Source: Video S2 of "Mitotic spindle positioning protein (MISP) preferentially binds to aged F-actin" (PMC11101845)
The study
MISP is found at the rootlets, the basal ends of the actin bundles inside intestinal microvilli. The authors use purified proteins and TIRF microscopy, which images only a thin layer next to the coverslip, to test how MISP interacts with actin filaments.

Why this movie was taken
It tests MISP fixed to a surface rather than free in solution. There are no cells. Human EGFP-MISP (green), purified from insect cells, was attached to the coverslip through antibodies. Rabbit muscle actin, partly rhodamine-labelled (magenta), was allowed to polymerise for about 5 min and then flowed in as short, still growing filaments that were not themselves tethered. The two ends of a filament differ: at the actin concentration used (500 nM), growth is expected only from the barbed end, not the pointed end, so the direction of growth shows which end is which. Single panel, two colours merged; the clock is in min:sec, from 00:00 to 30:00. Scale bar 3 µm.

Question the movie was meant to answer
Does surface-attached MISP hold actin filaments arriving from solution, and if so, at which part of the filament?

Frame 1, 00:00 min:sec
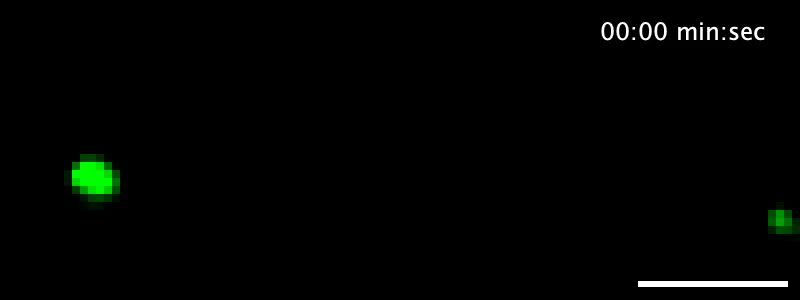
Surface-bound MISP is waiting here without any actin. In intestinal cells, each microvillus is built on a bundle of parallel actin filaments whose barbed ends point to the tip and whose pointed ends reach down into the rootlet, where MISP sits. A rootlet protein could bind along filament sides, or it could favour the pointed end, and purified parts let that be tested without other bundlers. Antibodies fix EGFP-MISP to the glass, while short rhodamine-actin filaments arrive untethered and keep adding subunits at their barbed ends. A filament held by MISP should stay in the thin TIRF layer as it lengthens. If MISP holds the pointed end, the filament should grow away from the spot; if it holds the barbed end, new subunits would have to insert at the spot; side binding would leave actin extending on both sides.

At 00:00 the EGFP signal marks two MISP sites several micrometres apart, one much brighter than the other. The bright one probably contains many MISP molecules, perhaps a cluster, though intensity alone cannot give a count. No rhodamine signal appears at either site or on the bare glass between them, so no filament has yet been detectably captured; actin may still be present in solution above the imaged layer.

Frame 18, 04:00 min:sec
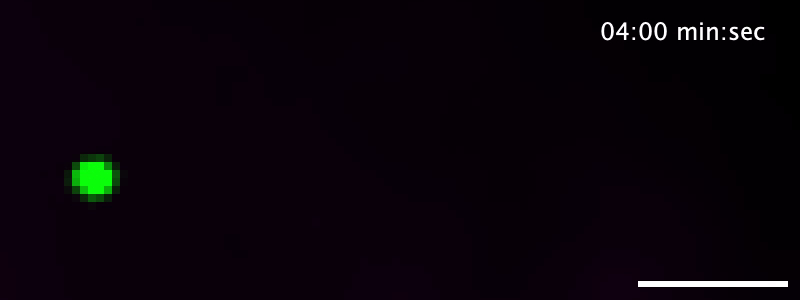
Rhodamine-actin has probably only just reached the chamber. The surface carried no detectable actin signal through 03:20, but by 03:40 a very faint, uneven rhodamine haze is present, and it is still there at 04:00. Unbound monomers and filaments diffusing through the thin TIRF layer would blur into such a haze, although a background shift during exchange of the solution could look similar. The first note allowed for actin already above the glass at 00:00; the early minutes now look more like a MISP-only baseline.

The bright MISP site stays in place throughout, as expected for protein firmly held by antibodies. The weaker site is undetectable at 01:00 and again at 04:00 but returns in between, so its few EGFP molecules are probably blinking or moving in and out of the imaged layer, not detaching. Another weak EGFP signal between the two sites is visible at 01:00 and 01:20, is gone by 01:40, and reappears at the same place at 03:40. That fits a bound MISP molecule that blinks, or repeated binding at one antibody, better than a single chance touch. MISP has captured no visible filament yet, so the choice between end and side binding remains open.

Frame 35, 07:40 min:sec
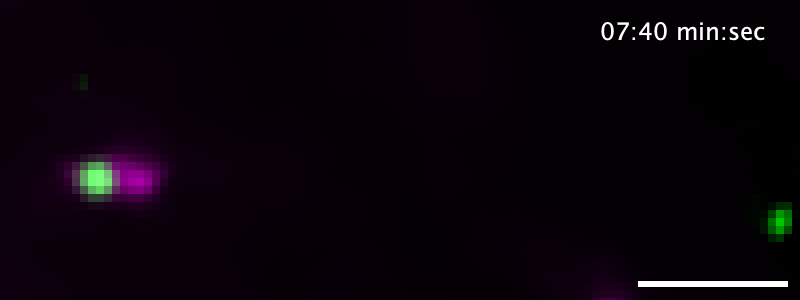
MISP has now caught its first filament: by 06:40 a short rhodamine-actin filament is joined to the bright MISP site, and actin is still held there at 07:40. The actin overlaps the EGFP at one end and extends about 1.2 µm to one side. Its free part points in nearly opposite directions at 06:40 and 07:00, swings by about 100° by 07:20, and comes close to level by 07:40, while the overlapping end stays put. A filament held near one end and turning freely by thermal motion would behave this way, so MISP works here as a swivel. This argues against attachment along much of the filament's length, although a side contact close to the end would look similar. With 20 s between images, the 06:40 filament could also have left and been replaced by another before 07:00.

Elsewhere, actin enters the thin TIRF layer at 05:40, 06:00 and 06:20 but does not stay in place on bare glass. The filament passing near MISP at 06:20 may be the one captured, but the sampling cannot prove it.

Which end MISP holds remains unknown until clear growth reveals the barbed end. Weak EGFP signals elsewhere still come and go, and carry no visible actin.

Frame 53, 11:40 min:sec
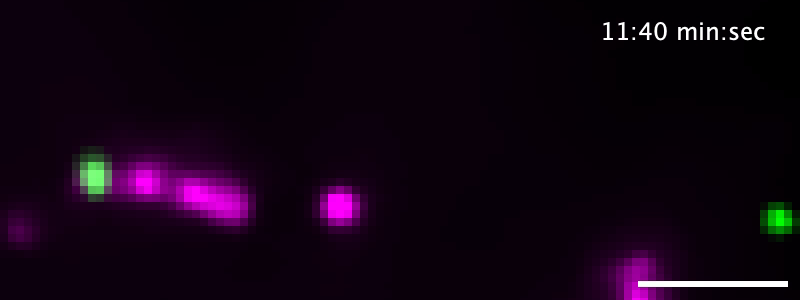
The MISP-held filament is now growing, and growing away from its anchor. Its free end moves from about 1.3 µm from the MISP site at 07:40 to about 3.2 µm at 11:40, advancing fairly steadily at roughly 0.5 µm/min. That is about 3 subunits per second, plausible for barbed-end growth in 500 nM actin. No lasting actin extension emerges on the other side of MISP, so binding midway along the side is unlikely.

The simplest reading is that MISP holds the pointed end, or the side very close to it, leaving the barbed end free. Subunits inserting at MISP would also push the tip outward, but a brighter actin patch stays about 1 µm from MISP at 10:20, 11:00 and 11:40, which favours distal growth. This support is tentative, because bending through the TIRF layer could also create the uneven brightness and the dim stretches at 11:40.

The weaker MISP site fades around 10:20 and returns, favouring blinking or a focus change over detachment. It has captured no visible actin.

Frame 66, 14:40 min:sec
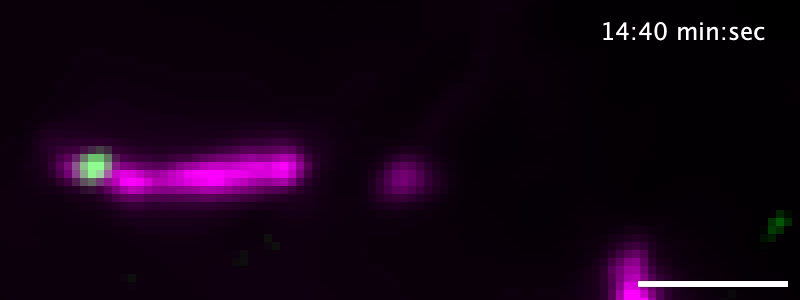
MISP keeps its hold while the captured filament lengthens at the far end, but the filament also seems to slip a little through the anchor. The free tip goes from about 3.2 to 4.3 µm from the MISP site, roughly 0.35 µm/min, apparently slower than before. The brighter patch near MISP moves the other way, from about 1 to 0.75 µm. Measured from that patch, the tip still gains nearly 0.5 µm/min, or about 3 subunits per second, so barbed-end growth need not have slowed. Subunits inserted at MISP would have pushed the patch outward, not inward, which again favours addition at the distal tip. The distal part bends one way at 13:00, the other at 13:40 and back by 14:00, so it is untethered and flexing thermally.

The earlier note found no lasting actin on MISP's other side, but from about 12:20 to 12:40 a faint stub appears there and recurs. Blur included, actin now reaches about 0.7 µm behind the MISP centre, against 0.45 µm before. The stub grows out by about as much as the patch moves in, as expected if one filament is shifting lengthwise. MISP may therefore grip the side near the pointed end, leaving a short tail, with a hold loose enough to slide. A second short filament could make a stub, but would not by itself move the patch.

Actin spots on bare glass at 11:40 and 14:40 are transient. Another filament persists at the edge of the field, but its anchor is out of view.

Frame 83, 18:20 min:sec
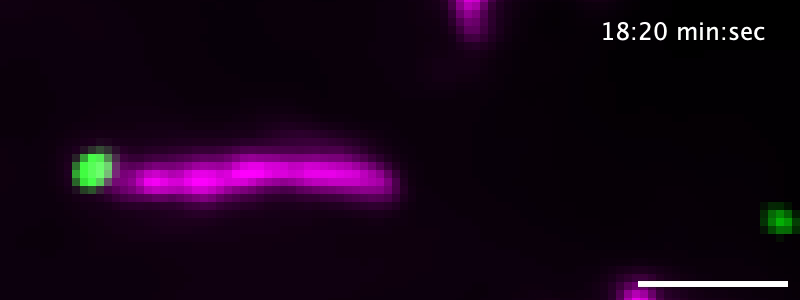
MISP still holds its filament, which keeps growing away from the anchor while also sliding outward through it. The free tip advances from about 4.3 to 6.1 µm from the MISP site, roughly 0.5 µm/min. Part of this is not growth: the brighter actin patch shifts from about 0.8 to 1.3 µm from MISP over the same time. Measured from that patch, the tip gains roughly 0.35 µm/min, or about 2 subunits per second. The distal part swings to a sharp angle at 17:00 and lies nearly straight again by 17:40, so it is free while the end at MISP stays pinned.

The short tail behind MISP persists to 16:00, shrinks from 16:20 and is gone by 17:40. It retracts by about as much as the patch moves out. Between 17:20 and 17:40 the actin edge behind MISP, the patch and the tip all move the same way by 0.3 to 0.5 µm, while the MISP site moves by less than 0.1 µm. The filament has therefore probably slid lengthwise, bringing its pointed end close to the anchor. Tail bending out of the TIRF layer or loss of a second filament would not move the patch as well. Insertion at MISP should have carried the patch nearly 2 µm, so distal barbed-end growth remains favoured.

The two MISP sites brighten and dim largely independently, so blinking is a likelier cause at the weaker site than a shared focus change or recruitment; it still holds no visible actin.

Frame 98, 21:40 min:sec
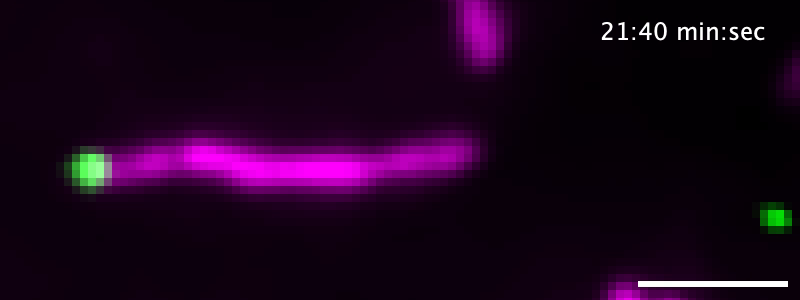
MISP keeps its grip on one end of the filament while the other end lengthens, as expected if the barbed end is free. The tip goes from about 6.1 to 7.8 µm from the MISP site, averaging 0.5 µm/min or 3 subunits per second. The visible advance is uneven: about 0.8 µm appears in the 20 s between 19:40 and 20:00, far too fast for steady growth, then almost none until 21:40. A tip that had been lifted out of the TIRF layer and settled back is a likely reason; end-to-end joining with a short filament is possible but was not seen.

A neighbouring filament now reaches into the field. At 21:20 the held filament's tip curls toward the neighbour's end, with only dim actin in the gap, but by 21:40 the two are clearly apart. This was a near or passing contact, or a dim stretch of filament lifted off the glass, not a lasting join.

Actin patches about 1.3 and 2.2 µm from MISP at 18:20 have counterparts at those distances later, although their brightness changes. That argues against subunits being inserted at MISP, and against much further sliding. The tail behind MISP does not return, so attachment at or very near the pointed end is now better supported. The distal part still flexes from side to side, and the weaker MISP site remains empty.

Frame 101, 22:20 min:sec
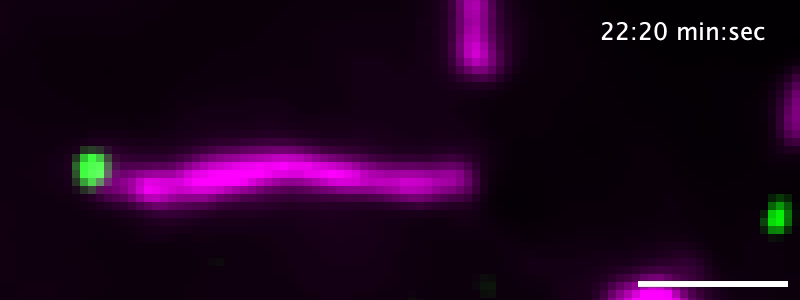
MISP keeps the captured filament at the surface, but its visible lengthening has stalled. The tip is about 7.8 µm from the MISP site at 21:40 and 7.6 µm at 22:20, so it has hardly advanced since 20:00, when growth at the earlier rate would have added about 1 µm. The barbed end may have paused, or new actin may be growing up out of the TIRF layer. Bending hides too little length to explain it: the distal part curls aside at 22:00 and is nearly straight again by 22:20. Meanwhile the neighbouring filament's end moves further into the field, so actin supply has probably not run out, although that filament could also be sliding.

Actin overlapping the bright MISP site is brighter at 21:40 and dimmer at 22:00 and 22:20, but the dimmer level is no lower than in several images around 20:00. The stretch next to MISP flips from one side of the anchor at 21:40 back to the other, where it also lay at 20:20 and 21:00. Both changes fit a filament flexing about a fixed hold and give no sign that the contact is loosening. The patches about 1.2 and 2.2 µm from MISP hold their distances, so the filament has not clearly slid outward. The weaker MISP site dims and recovers, still without actin.

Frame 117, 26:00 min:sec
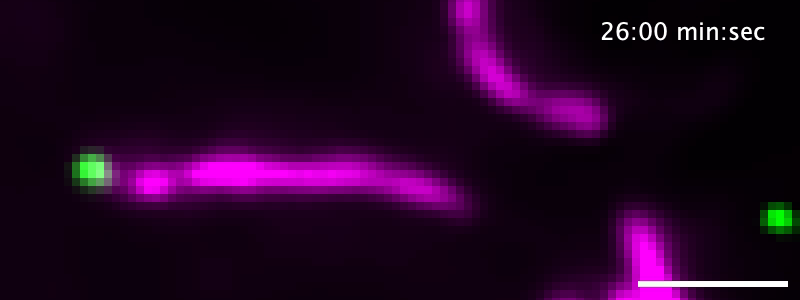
MISP still holds the captured filament, which has hardly lengthened at its far end: the tip is about 7.6 µm from the MISP site at 22:20 and 7.5 µm at 26:00. At its earlier rate it would have added nearly 2 µm. Actin shortage is an unlikely cause, because a neighbouring filament extends from about 1.5 to 4 µm inside the field, roughly 0.7 µm/min, and another also advances. Their anchors are out of view, so sliding could contribute. A paused or blocked barbed end, or a tip growing up out of the TIRF layer, remains possible. Occasional barbed-end pauses are known from other TIRF work on surface-tethered filaments, where some authors put them down to artefacts (PMC4375888). The tip's dim taper slightly favours growth out of the layer here.

The distal part bends toward the neighbour at 23:20 and 24:00, when the two ends come close, then away from 24:20, without joining it, so it is still free. Actin still overlaps the edge of the bright MISP site, varying in brightness without a lasting fall, and the patch about 1.2 to 1.3 µm away keeps its distance. The grip therefore looks stable, with no further sliding. The weaker MISP site blinks off at 22:40 and 24:40 and returns, still without actin.

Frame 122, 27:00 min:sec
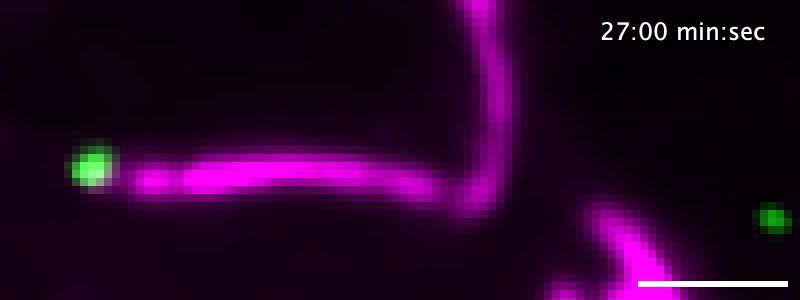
The MISP-held filament's distal end now meets a neighbouring filament, while MISP keeps its grip at the other end. At 26:20 the neighbour's end still lies about 3 µm from the held filament's tip. By 26:40 the neighbour has swung down to meet it, and the two still meet almost at a right angle at 27:00. The neighbour is about 4 µm long in view at both 26:00 and 26:40, so thermal bending, not growth, explains this approach.

End-to-end annealing needs a barbed end to meet a pointed end. If both free ends are the growing barbed ends, as the earlier advance suggests, they should not anneal, so chance contact or overlap is likelier. No EGFP-MISP signal appears at the junction to suggest a MISP bridge.

The held filament shows no clear growth before contact hides its tip. Actin still overlaps MISP's edge, and the patch about 1.2 µm away keeps its distance. The weaker MISP site remains empty.

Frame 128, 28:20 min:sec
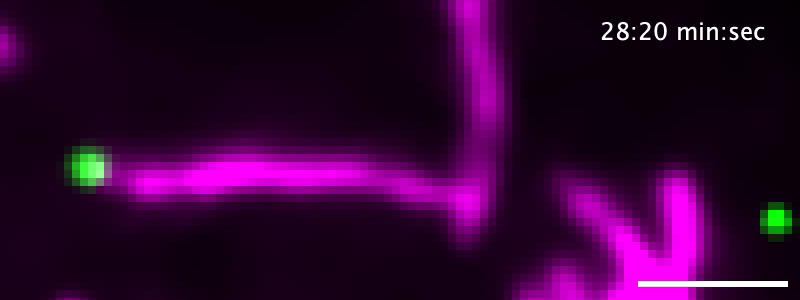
MISP keeps its hold on one end of the filament, while the contact at the other end now looks more like a crossing than a join. The two filaments have met near a right angle since 26:40, and the corner stays about 7.6 µm from MISP. By 28:20 a stub of roughly half a micrometre or more projects beyond it, in line with the neighbour. The neighbour has probably grown or slid past the held filament, although the held filament's own tip could have bent that way. Either reading weakens end-to-end annealing, and the persistent contact may be limiting the distal part's swing, which is now small.

Near the weaker MISP site, a second actin arm about 2 µm long appears between 27:20 and 27:40, far too fast for growth at the earlier rates, so it swung or settled into view. Its tip comes within about 1 µm of that site but is not captured, and pivots away by 28:20.

Actin still overlaps the bright MISP site's edge, and the patch about 1.2 µm away keeps its distance, so there is no sign of slippage.

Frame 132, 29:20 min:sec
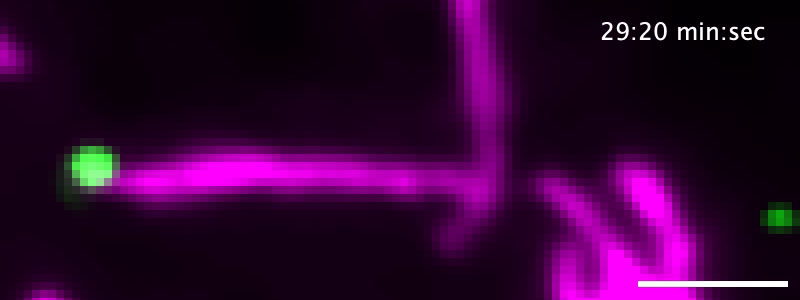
MISP holds its filament while the far end stays in contact with its neighbour, and the extra stub now looks more like the neighbour's own end. At 28:40 the neighbour curves smoothly into the stub, and by 29:20 the stub reaches just over 1 µm past the contact, angled back toward MISP. The held filament would have to turn through more than a right angle to form it, unlikely for stiff actin, so the two probably cross. The stub's extension fits growth of the neighbour, though its end may simply have settled into the TIRF layer.

The held filament bows at 29:00 and straightens by 29:20 without losing contact with MISP's edge, so the anchor withstands this flexing. The contact remains about 7.6 to 7.8 µm away.

At the weaker MISP site, a dim actin signal appears at 28:40 while EGFP is undetectable, and is gone by 29:00. This may be a brief encounter or chance passage, but not stable capture. The nearby filament's arm swings toward that site and away again without being caught.

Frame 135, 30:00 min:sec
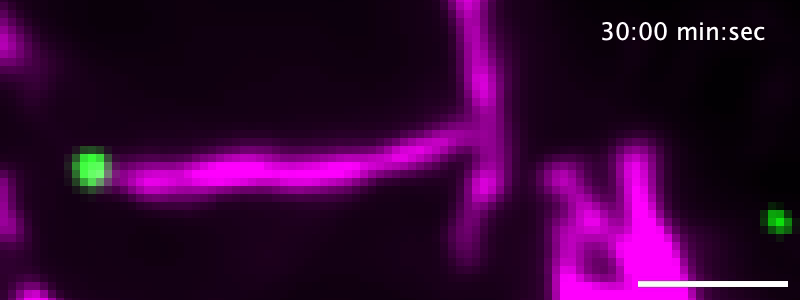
MISP keeps hold of one filament end to the close of the movie, while the far end proves not to be joined to its neighbour. The contact moves slightly toward the neighbour's end by 29:40, then about 1.4 µm back along it by 30:00. A bright patch on the neighbour hardly moves in those last 20 seconds, so the held filament bends and slides over it. The neighbour now continues about 2.5 µm past the contact, ruling out stable annealing. Its end barely advances, so the longer stub reflects sliding and straightening, not growth.

Actin still meets MISP's edge, though the link is dim. About 23 minutes of capture, with earlier growth at the far end, favours MISP holding at or near the pointed end, as a rootlet protein might. MISP may recognise the older, ADP-rich actin there, but nucleotide state is not visible. This is one filament, and the early tail leaves side binding near that end possible; the weaker site captured none.

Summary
MISP, fixed to the glass by antibodies, acts here as an anchor for untethered actin filaments that lengthen by adding subunits, expected only at the barbed end. The baseline at 00:00 shows two EGFP-MISP sites and no visible actin; a rhodamine haze arrives by 03:40. By 06:40 the brighter site has captured a short rhodamine-actin filament near one end, and the free part swivels widely around it. From 07:40 to about 20:00 the free tip advances from about 1.3 to 7.8 µm from MISP, averaging 0.5 µm/min or roughly 3 subunits per second. The actin patch nearest MISP stays within about 1.3 µm of it throughout, so subunits are probably added at the far end. A short tail behind MISP appears from about 12:20 as that patch moves inward, and is gone by 17:40 as it moves outward, which suggests lengthwise sliding through the anchor. Visible lengthening stalls after 20:00. From 26:40 a neighbouring filament crosses the distal end, and by 30:00 their contact has slid, ruling out stable annealing. MISP keeps its filament to the end, about 23 minutes after capture; the weaker site holds none.

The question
Partly answered. Surface-attached MISP appears to hold an actin filament, most likely at or near its pointed end. The 11:40 and 21:40 frames are the key evidence: the filament lengthens away from a fixed MISP site, while a patch stays about 1 to 1.3 µm from it. Insertion at MISP would have carried that patch outward by several micrometres. The 27:00 and 30:00 frames show lasting attachment, although the link is dim. In the paper's Video S1, free EGFP-MISP also gathers strongly at the non-growing end of a tethered filament, with weaker spots along it. Polarity is inferred from growth, and the early tail with its sliding points to side binding near the pointed end at first, not a strict end cap. This is one filament at one site, with no MISP-free antibody control here, so preference and specificity need many capture events.

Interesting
1. The held filament's visible growth stalls from about 20:00, before the crossing, while a neighbour extends. Its barbed end may have paused, as is occasionally seen in other TIRF work (PMC4375888), or its tip may have grown out of the TIRF layer. The stall in visible length is fairly certain; its cause is not. Deeper TIRF illumination or fresh actin of another colour would separate these.

2. The tail and the nearest patch move together: about 0.3 µm backward between roughly 12:00 and 14:40, then about 0.5 µm outward by 17:40, after which the patch keeps its place. MISP may first grip the side loosely, then hold more firmly once the pointed end reaches the anchor. Confidence is moderate that the filament slid, and low that the hold then tightened. Filaments with differently labelled segments, pulled by gentle flow, would test both.

3. Only the brighter MISP site captured a filament. Stable holding may need several MISP molecules, but with two sites this could be chance. Counting molecules by EGFP bleaching steps and comparing capture frequency and lifetime across many sites would test it.

